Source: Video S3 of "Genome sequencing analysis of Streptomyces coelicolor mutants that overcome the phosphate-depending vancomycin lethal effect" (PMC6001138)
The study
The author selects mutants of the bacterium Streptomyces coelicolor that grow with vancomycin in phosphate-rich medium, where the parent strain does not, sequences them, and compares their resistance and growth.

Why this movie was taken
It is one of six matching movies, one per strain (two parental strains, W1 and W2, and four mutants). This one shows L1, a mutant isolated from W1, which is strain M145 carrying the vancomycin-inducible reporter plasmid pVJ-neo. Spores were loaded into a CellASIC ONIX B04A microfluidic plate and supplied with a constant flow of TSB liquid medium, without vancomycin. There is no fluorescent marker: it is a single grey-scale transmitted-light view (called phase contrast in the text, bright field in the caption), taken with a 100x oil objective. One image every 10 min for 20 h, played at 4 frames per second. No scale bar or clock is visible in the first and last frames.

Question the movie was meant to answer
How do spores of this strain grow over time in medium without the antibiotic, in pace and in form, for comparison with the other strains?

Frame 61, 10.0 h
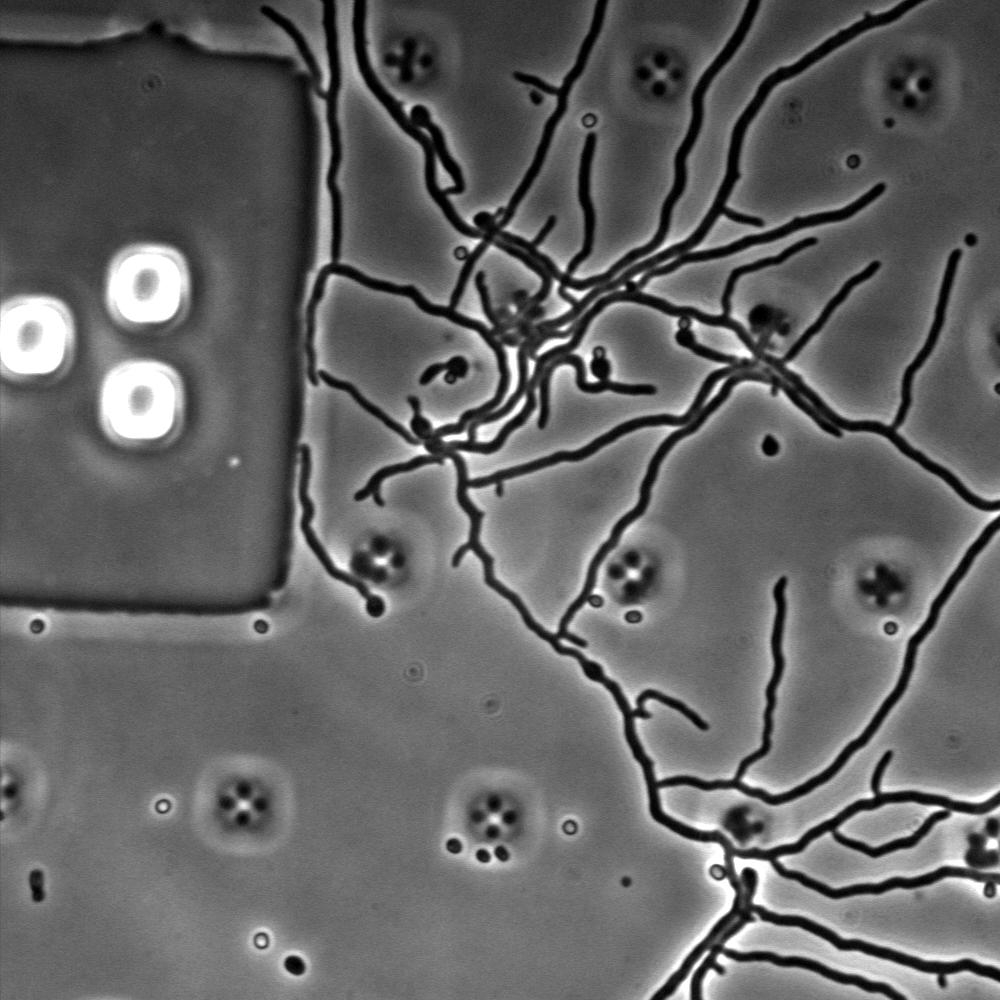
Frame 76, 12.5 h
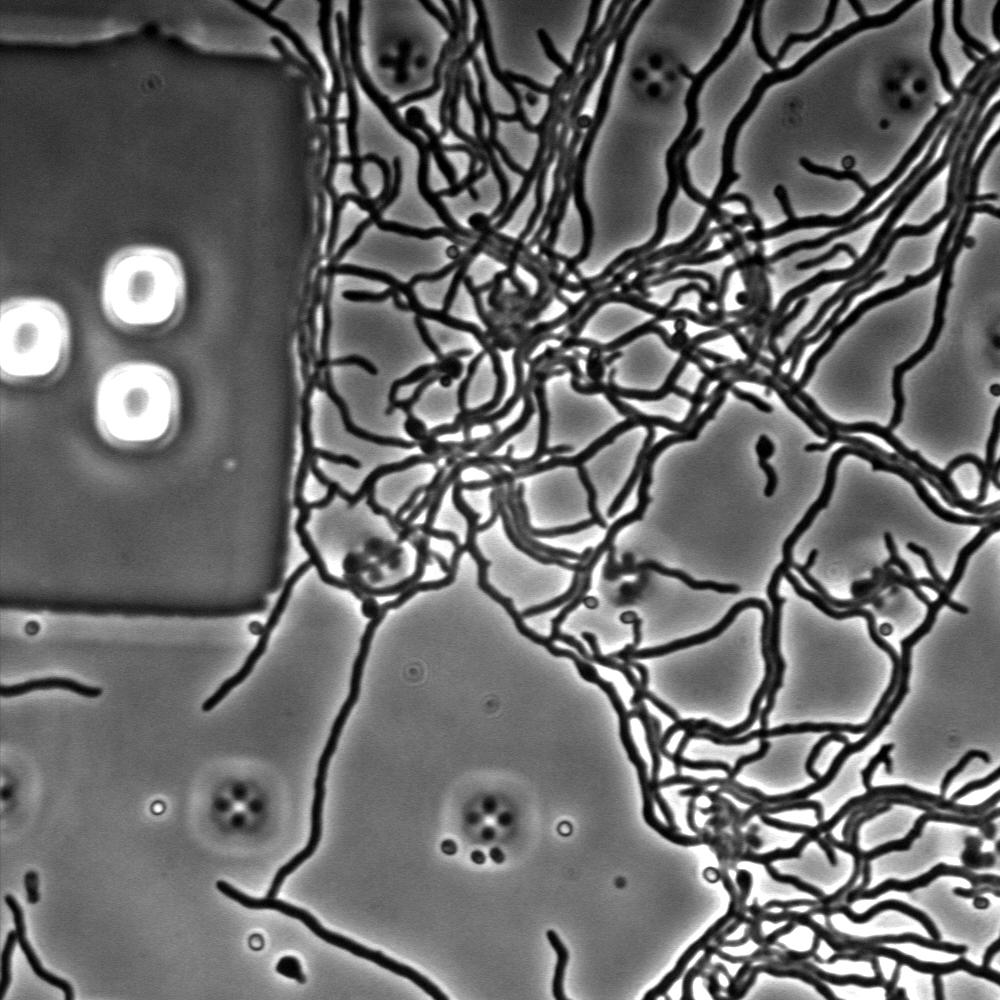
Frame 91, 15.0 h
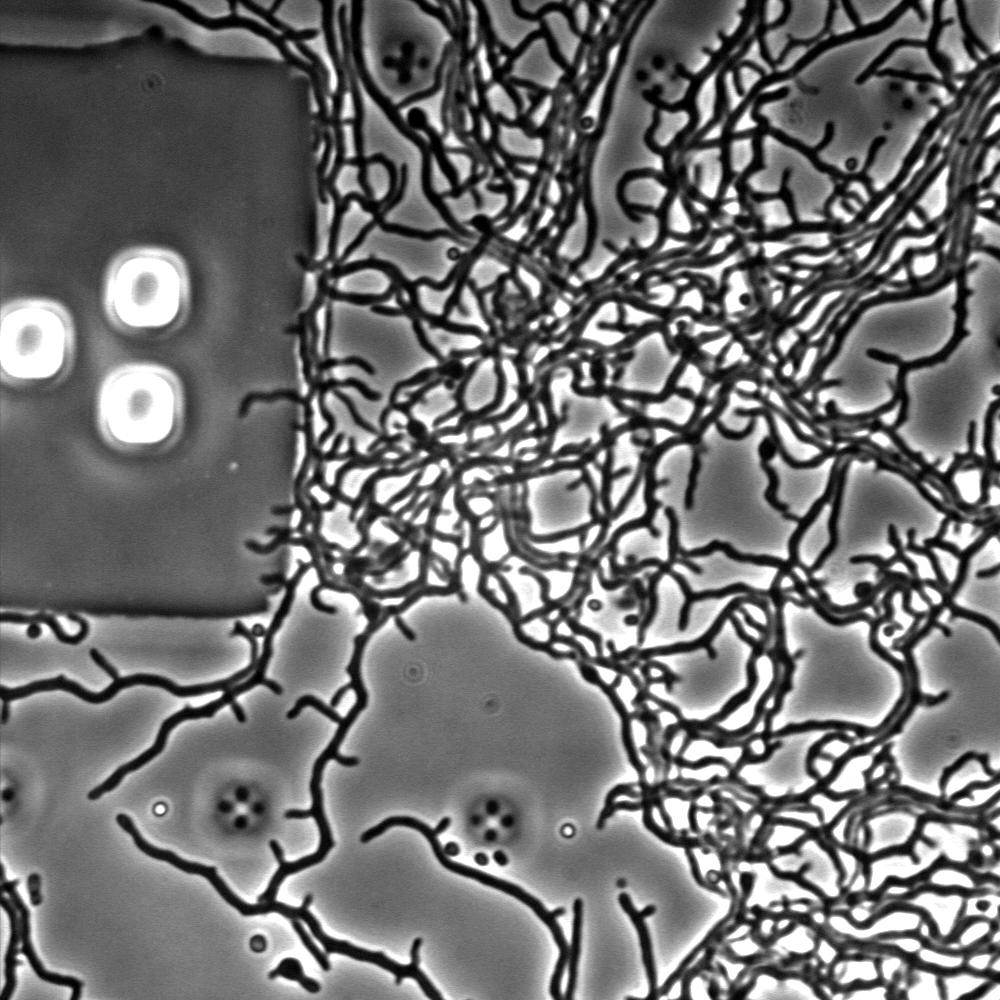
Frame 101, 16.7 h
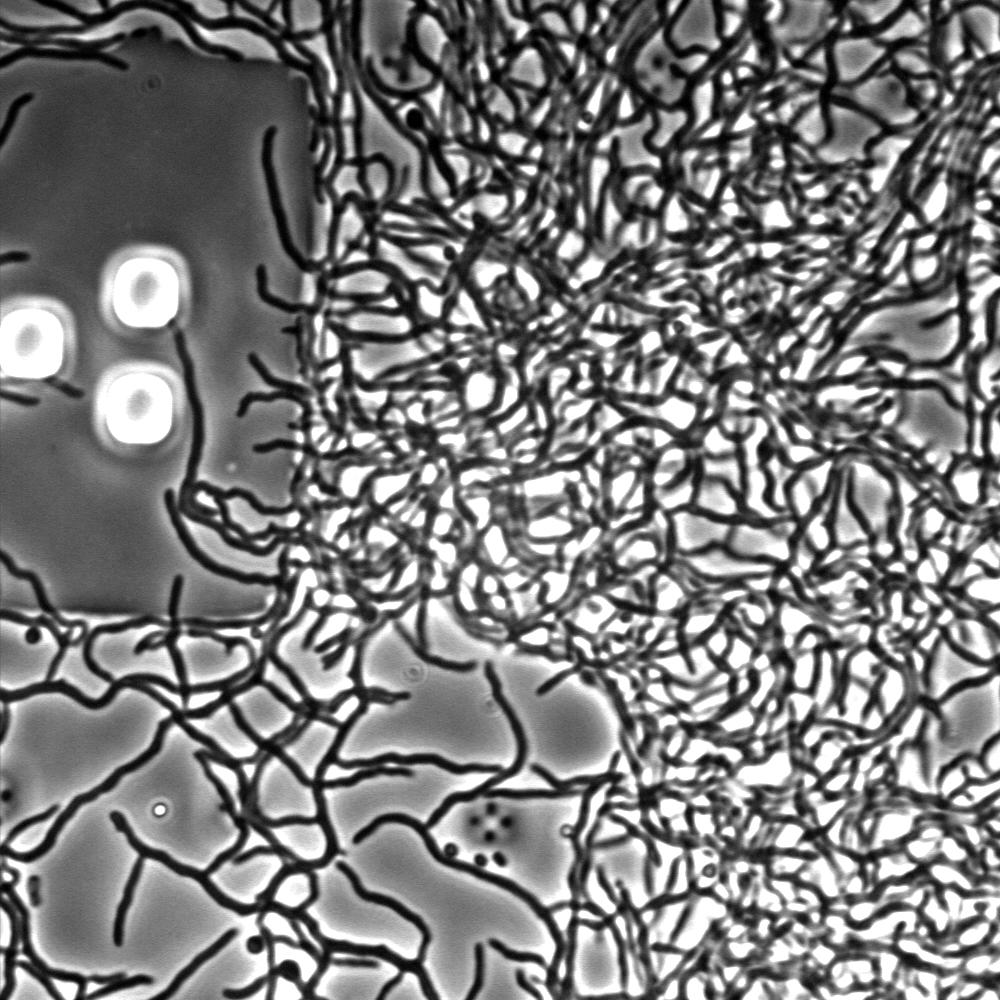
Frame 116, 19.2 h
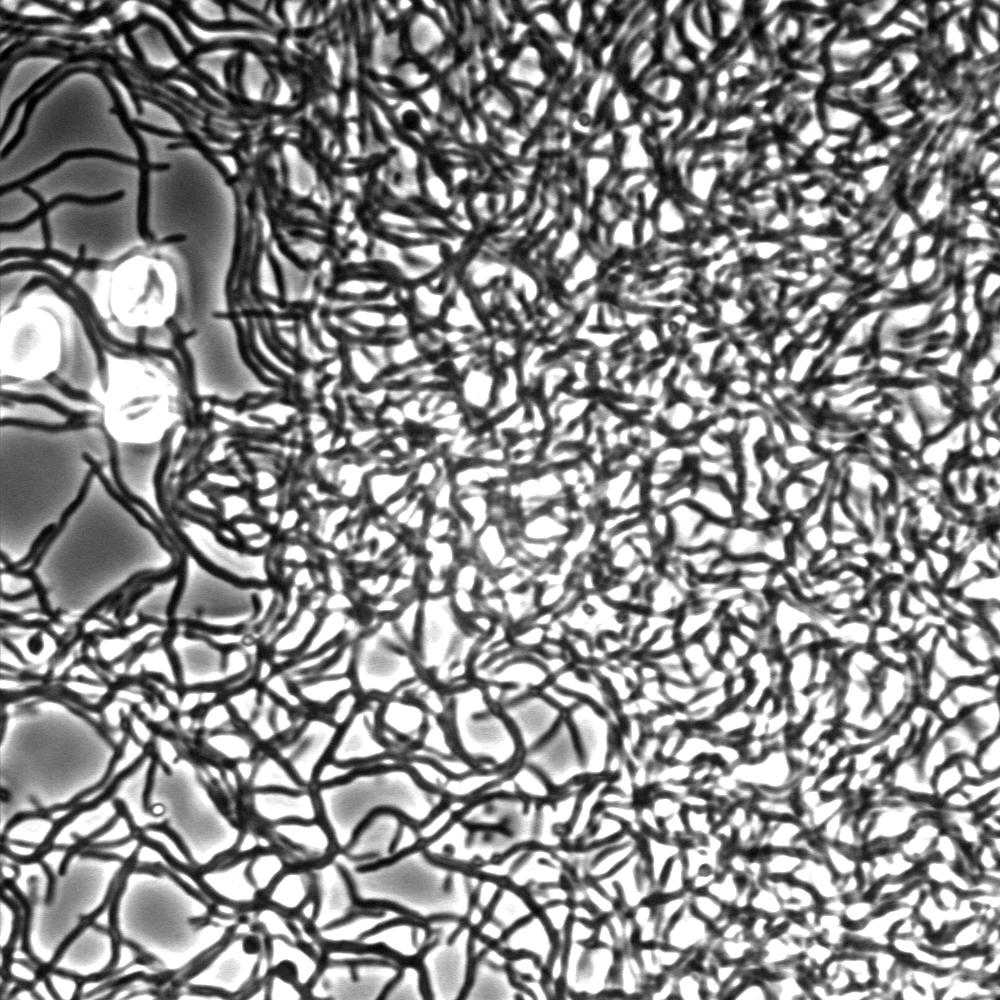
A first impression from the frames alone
Field-wide arrest of hyphal extension, then near-synchronous restart. Seen: hyphae extend briskly at about 13.0 h, almost stop by 14.2-14.5 h, and resume from about 14.7 h. The sparse tips in open space are nearly superimposable between 13.7 and 14.2 h. Crowding cannot silence distant, uncrowded tips together. Inference: either a shared physical cause (flow, temperature or medium interruption) or a metabolic switch such as diauxie in TSB with an internal or secreted signal. My notes record a similar halt in the L5 movie near 12.7 h but not in W1, W2, L2 or L4. The background does not mention it.

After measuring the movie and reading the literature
Shared growth stop in two strains, then side-branching
In 2 of 6 movies (L1 and L5, which carry the same mutation) the bacterial threads nearly stop growing and then restart partly from new side branches; matching stage jitter shows both were recorded in one session and reached their minimum at the same moment, so an unrecorded disturbance of that session is likely, though its cause is untested and the shared mutation cannot be fully ruled out.

Streptomyces hyphae lengthen at their tips and branch behind them. In the L1 movie this growth nearly stops: newly covered area falls from 4918 pixels per frame at frame 79 to 185 at frame 86, about 4%, and recovers from frame 89. Of 16 blocks in the field, 14 had enough growth to test and all 14 stopped and restarted. Sparse tips and a young germling stop too. Frames are not repeated and focus, brightness and hyphal width show no jump. The observation is confirmed.

The first reader did not mention the form of the restart. By eye, some old tips stay parked while side branches appear along the same hyphae; others resume. An automatic count agrees (30 ends from 19, 24 of them away from old ends), but cannot separate new branches from tips that moved.

L5 stops as well, at frame 76, with side branches and one lysed segment. The other four movies show no such dip in the frames measured. Both stopping strains carry VanS Gly77Asp, which keeps the resistance genes on.

Two tests that the causal claim needs could not be run: no run logs are available, and no other genotype was shown in the same session. What can be tested is timing. Jitter of fixed device features in L1 matches L5 ten frames earlier, r = 0.85, and 0.76 using only frames before the stop; unrelated pairs reach at most 0.39, and W1/W2, as a positive control, match at 0.94 with lag 19. L1 and L5 were therefore recorded in one session. On its clock both minima coincide and restarts fall within about a frame.

Against a sudden common shock, L5 declines gradually and its blocks stop at scattered times, while L1 falls sharply. No visible event marks a cause. I put an external disturbance at about 80%, with flow, medium, oxygen, osmolarity and temperature all untested. An effect of the shared mutation, alone or as sensitivity to the disturbance, stays at about 15%, because genotype and session coincide. Diauxie and programmed death are unlikely.

The passages of the paper that I read do not mention the stop. The response resembles a known one: after osmotic upshift S. coelicolor stops for 2-3 hours, then restarts from lateral branches. What is left is a caution: growth in L1 and L5 after about 12-13 h includes an interruption not seen in the other four movies.

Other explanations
1. Genotype effect or genotype-specific sensitivity: about 15%. For: L1 and L5 both carry VanS Gly77Asp with constitutive van expression; 2 of 2 mutants stop, 0 of 4 others do; if both chambers were loaded together, same clock time also means same time since loading; staggered L5 onset looks less like a sudden shock. Against: genotype is confounded with session (L1+L5; W1+W2; L2+L4 only weakly linked, r about 0.4 at lag 1); colony densities differ greatly, and one young L1 germling stops with old hyphae. 2. Diauxie or secreted signal: about 3%. Against: constant TSB flow by Methods, very different biomass in the two fields. For: same medium and gradual L5 onset; extracellular signal not tested. 3. Programmed death and temporary growth arrest: about 2%. For: one L5 segment lyses. Against: one clear segment only, no stop in parents. 4. Osmotic upshift as the particular disturbance: open subtype. For: stop then side branches. Against: no shrinkage in hyphal width, about 1 h rather than 2-3 h, some old tips resume. Flow or oxygen loss and temperature equally untested. 5. Imaging artefact: not supported.

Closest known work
PMC10117811 (opened by passages): review of Fuchino et al. 2017, whose original was not found. Osmotic upshift stops S. coelicolor for 2-3 h, then growth resumes from many lateral branches; downshift stops it about 30 min and old tips resume. Same: stop of the mycelium and side-branch restart. Left as new: only an unplanned, unidentified trigger, about 1 h stop with mixed tip and lateral restart, in two VanS G77D strains. PMC1249576 (opened by passages): S. antibioticus surface cultures have temporary growth arrests with rounds of death; differs in species, culture and extent of death. PMC3297577 (search abstract only): branch foci split from tips; no stop. PMC6727546 (search abstract only): Streptomyces microfluidic growth analysis.

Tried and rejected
Jitter comparison of L1 and L5 at equal frame numbers found no link; lag scanning found offset 10. First script printed nothing, two crashed, one ran out of time before L4 and L5 (completed). No shrinkage, focus, background or stage jump identifies a cause. L1 drift in x reverses from about f87, but hyphae may contaminate that crop, so not used. No clear front across the field. Median tip step in L5 was diluted by immobile ends and shows no clear dip. An earlier version of this report said all 16 blocks stopped; only 14 are testable.

